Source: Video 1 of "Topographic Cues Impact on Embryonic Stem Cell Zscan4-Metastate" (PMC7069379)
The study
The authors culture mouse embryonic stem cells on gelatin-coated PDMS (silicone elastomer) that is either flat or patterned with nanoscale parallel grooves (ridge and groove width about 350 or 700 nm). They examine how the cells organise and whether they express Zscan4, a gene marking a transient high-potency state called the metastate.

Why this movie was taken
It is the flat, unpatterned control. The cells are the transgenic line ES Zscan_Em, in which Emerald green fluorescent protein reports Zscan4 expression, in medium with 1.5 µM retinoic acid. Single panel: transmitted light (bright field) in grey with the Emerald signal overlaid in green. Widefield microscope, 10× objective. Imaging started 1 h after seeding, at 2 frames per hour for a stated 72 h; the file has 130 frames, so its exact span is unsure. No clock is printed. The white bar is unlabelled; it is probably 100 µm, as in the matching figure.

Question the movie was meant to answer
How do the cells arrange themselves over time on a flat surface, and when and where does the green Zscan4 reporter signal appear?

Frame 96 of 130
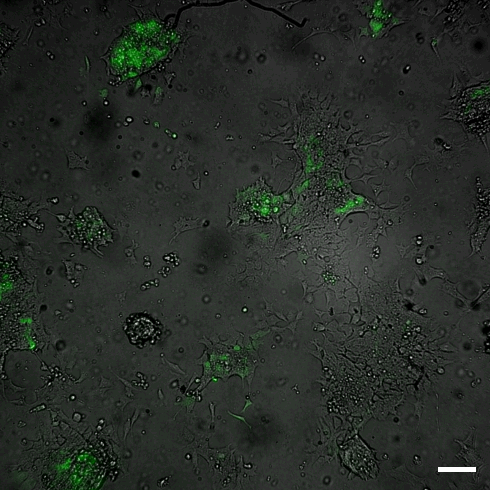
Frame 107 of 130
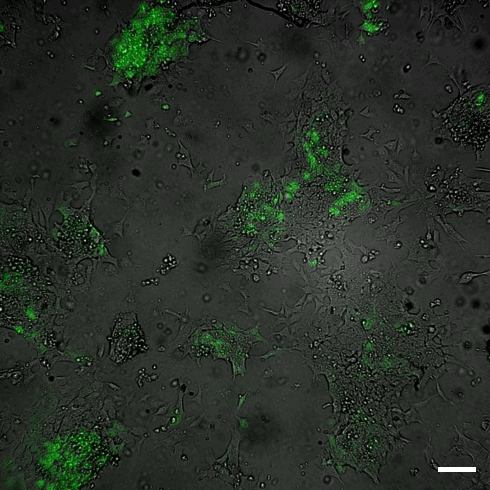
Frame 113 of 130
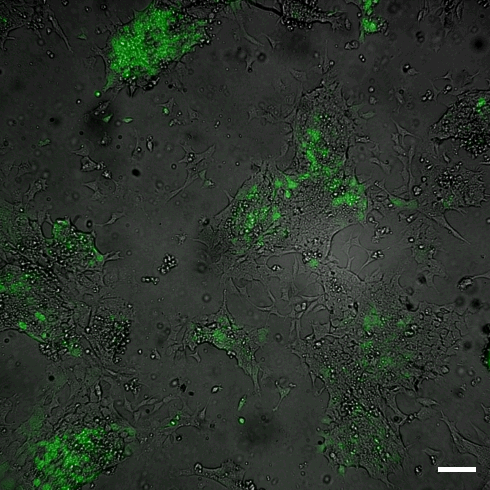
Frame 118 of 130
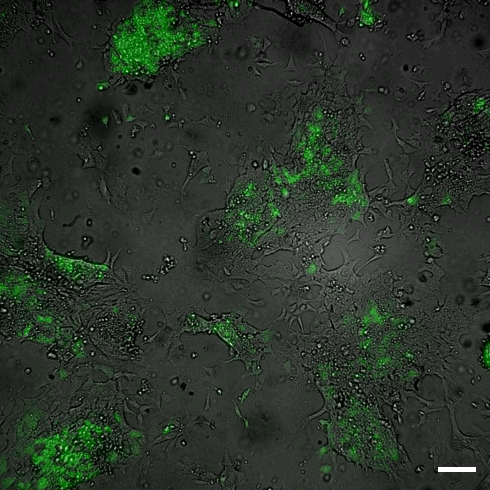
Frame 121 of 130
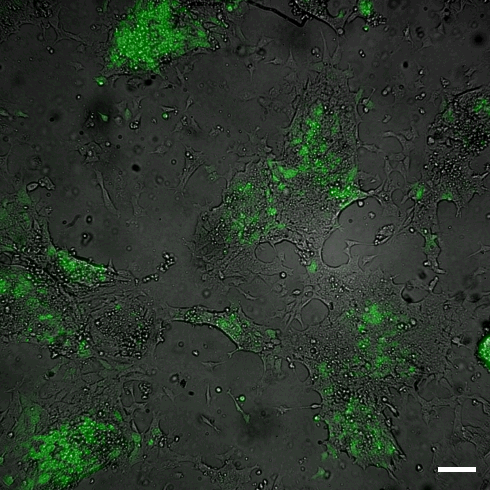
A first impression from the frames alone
Field-wide switch from spreading to smooth arcs and round holes, resembling active dewetting of a cell sheet. Seen: several compact colonies flatten between about frames 96 and 113. From about frame 111, ragged, pointed margins become smooth concave arcs. Rounded bare areas appear in several places: beside the central sheet, beneath it, near the right-hand strands and around the lower sheet. Some grow and some shrink. Known: in other epithelial sheets, holes and retraction can follow when contractility and cell-cell adhesion outgrow substrate adhesion. Inference: the colonies may cross a common wetting-to-dewetting threshold as they grow, or as retinoic acid changes adhesion or gelatin weakens on PDMS. The similar timing in separate colonies is the unexplained part.

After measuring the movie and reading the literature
Stem cell sheets grow smooth, arched edges late
Late in this one movie the stem-cell colonies join up and some edges pull into smooth arches around bare gaps, but bare ground reappears bit by bit (18 of 58 events after frame 111) while the cells go on covering the dish, so it is not a sudden field-wide peeling back.

What cannot be tested comes first: there is one flat movie, no myosin or traction data and no field without retinoic acid, so tension is inferred and repetition unknown.

On flat silicone the stem cells begin as scattered clusters, flatten, spread and fuse. Late on, many margins turn smooth, dark and concave around rounded bare areas. That is real, with no brightness, focus or splice step near it.

A simultaneous, field-wide switch is not supported. At 5 of 7 sites the first smooth edge precedes frame 111, the earliest at about 80. In an unselected, jitter-corrected survey of 504 tiles, 58 clusters of covered ground became bare from frame 71 on, only 18 of them at or after 111, with no late peak. Meanwhile bare ground shrank from 0.55 of the field to 0.21, and from frame 111 newly covered tiles outnumbered re-bared ones 99 to 42. The grooved movies re-bare at similar or higher rates per covered tile.

Some results lean the other way. Of six hand-picked gaps, three went from about fully covered to at least 0.6 bare after frame 100, two partly reopened and one did not. The left colony's upper edge moved roughly 150 um in about 3.5 hours. The arc detector peaks at about 118-123, though it is crude. The central hole is not simply a gap never filled: cells partly occupied it by frame 105 and it then reopened, and jitter does not explain that. These gaps were picked because they were visible late, and two of them filled again.

The simplest reading is contractile margins anchored at a few points while colonies merge. The paper's flat samples at 72 h show a smooth concave margin with actin signal along it, and the same outline in E-cadherin. Natural concave edges with actin bundles are known in MDCK colonies, cable-driven smooth edges in keratinocyte gaps, and inward traction at human ESC colony edges. Real contractile dewetting in smooth-muscle sheets begins with rupture and ends in clusters, which is not seen here.

Neither grooved movie forms a sheet, so enclosed gaps are absent from 2 of 2; one has concave edges between anchor points. The passages read in the paper describe flat coverage but not arcs, holes or retraction. Supplementary Fig S2, actin on flat, could not be opened.

Verdict: real shapes, but a synchronous dewetting switch is unsupported; probably ordinary tissue mechanics in one field. A late rise in contractility remains possible and untested.

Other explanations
1. Shared wetting-to-dewetting threshold (about 8%). For: 3 of 6 zones go from about covered to at least 0.6 bare after f100, including about 150 um of edge shift in about 3.5 h; late arc peak. Against: unselected events show no late cluster, coverage rises, 99 tiles gained against 42 lost from f111, two reopened gaps fill again. 
2. Retinoic-acid-driven or density-driven rise in contractility or cohesion, adding to edge shaping (about 13%). For: the late arc peak and reopening zones; RA throughout. Against: no control; RA and density cannot be separated.
3. Gelatin weakening or local detachment (about 3%). For: the paper invokes force-driven local detachment, on ps-350. Against: single spread cells persist inside the bare areas and reopened gaps fill again.
4. Medium change, focus or splice artefact (about 1%). Against: no step at 96-130. A gentle undocumented event cannot be excluded.

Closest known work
Nearest: PMC12527913 (passages opened): spontaneously curved MDCK colonies have lamellipodia at convex and actin bundles at concave edges. Same: natural concave margins. Differs: MDCK, fixed and stained. Left as new here: only the live sequence in mouse ESC on flat PDMS, one movie.
PMC4309897 (passages opened): keratinocytes close non-adherent gaps with high-contrast smooth edges and anchored actin cables. Differs: imposed gaps.
PMC4585749 (passages opened): human ESC colony edges are rich in actin and active myosin and carry inward traction, also on elastic PDMS. Differs: no arcs or holes in the passages read.
PMC10008632 (passages opened): smooth-muscle sheets rupture into holes by contraction, then actively dewet into clusters. Same: bared substrate after coverage. Differs: rupture of an intact layer and cluster formation, not seen here.
PMC4510701 and PMC10482382: titles and abstracts only; gap geometry and front curvature choose crawling or cable.

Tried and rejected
Static-texture mask marked nearly the whole field covered. ROI test was biased by choosing regions bare at the end; hand-drawn zones share part of that bias, so an unselected tile test was added. I first blamed the f105 dip of the central hole on jitter; the jitter-corrected measure and always-bare tiles reject that. A check's absolute coverage is jitter-sensitive and superseded by a check. The arc detector is too insensitive for rates. Wetting searches did not return the expected active-wetting paper.

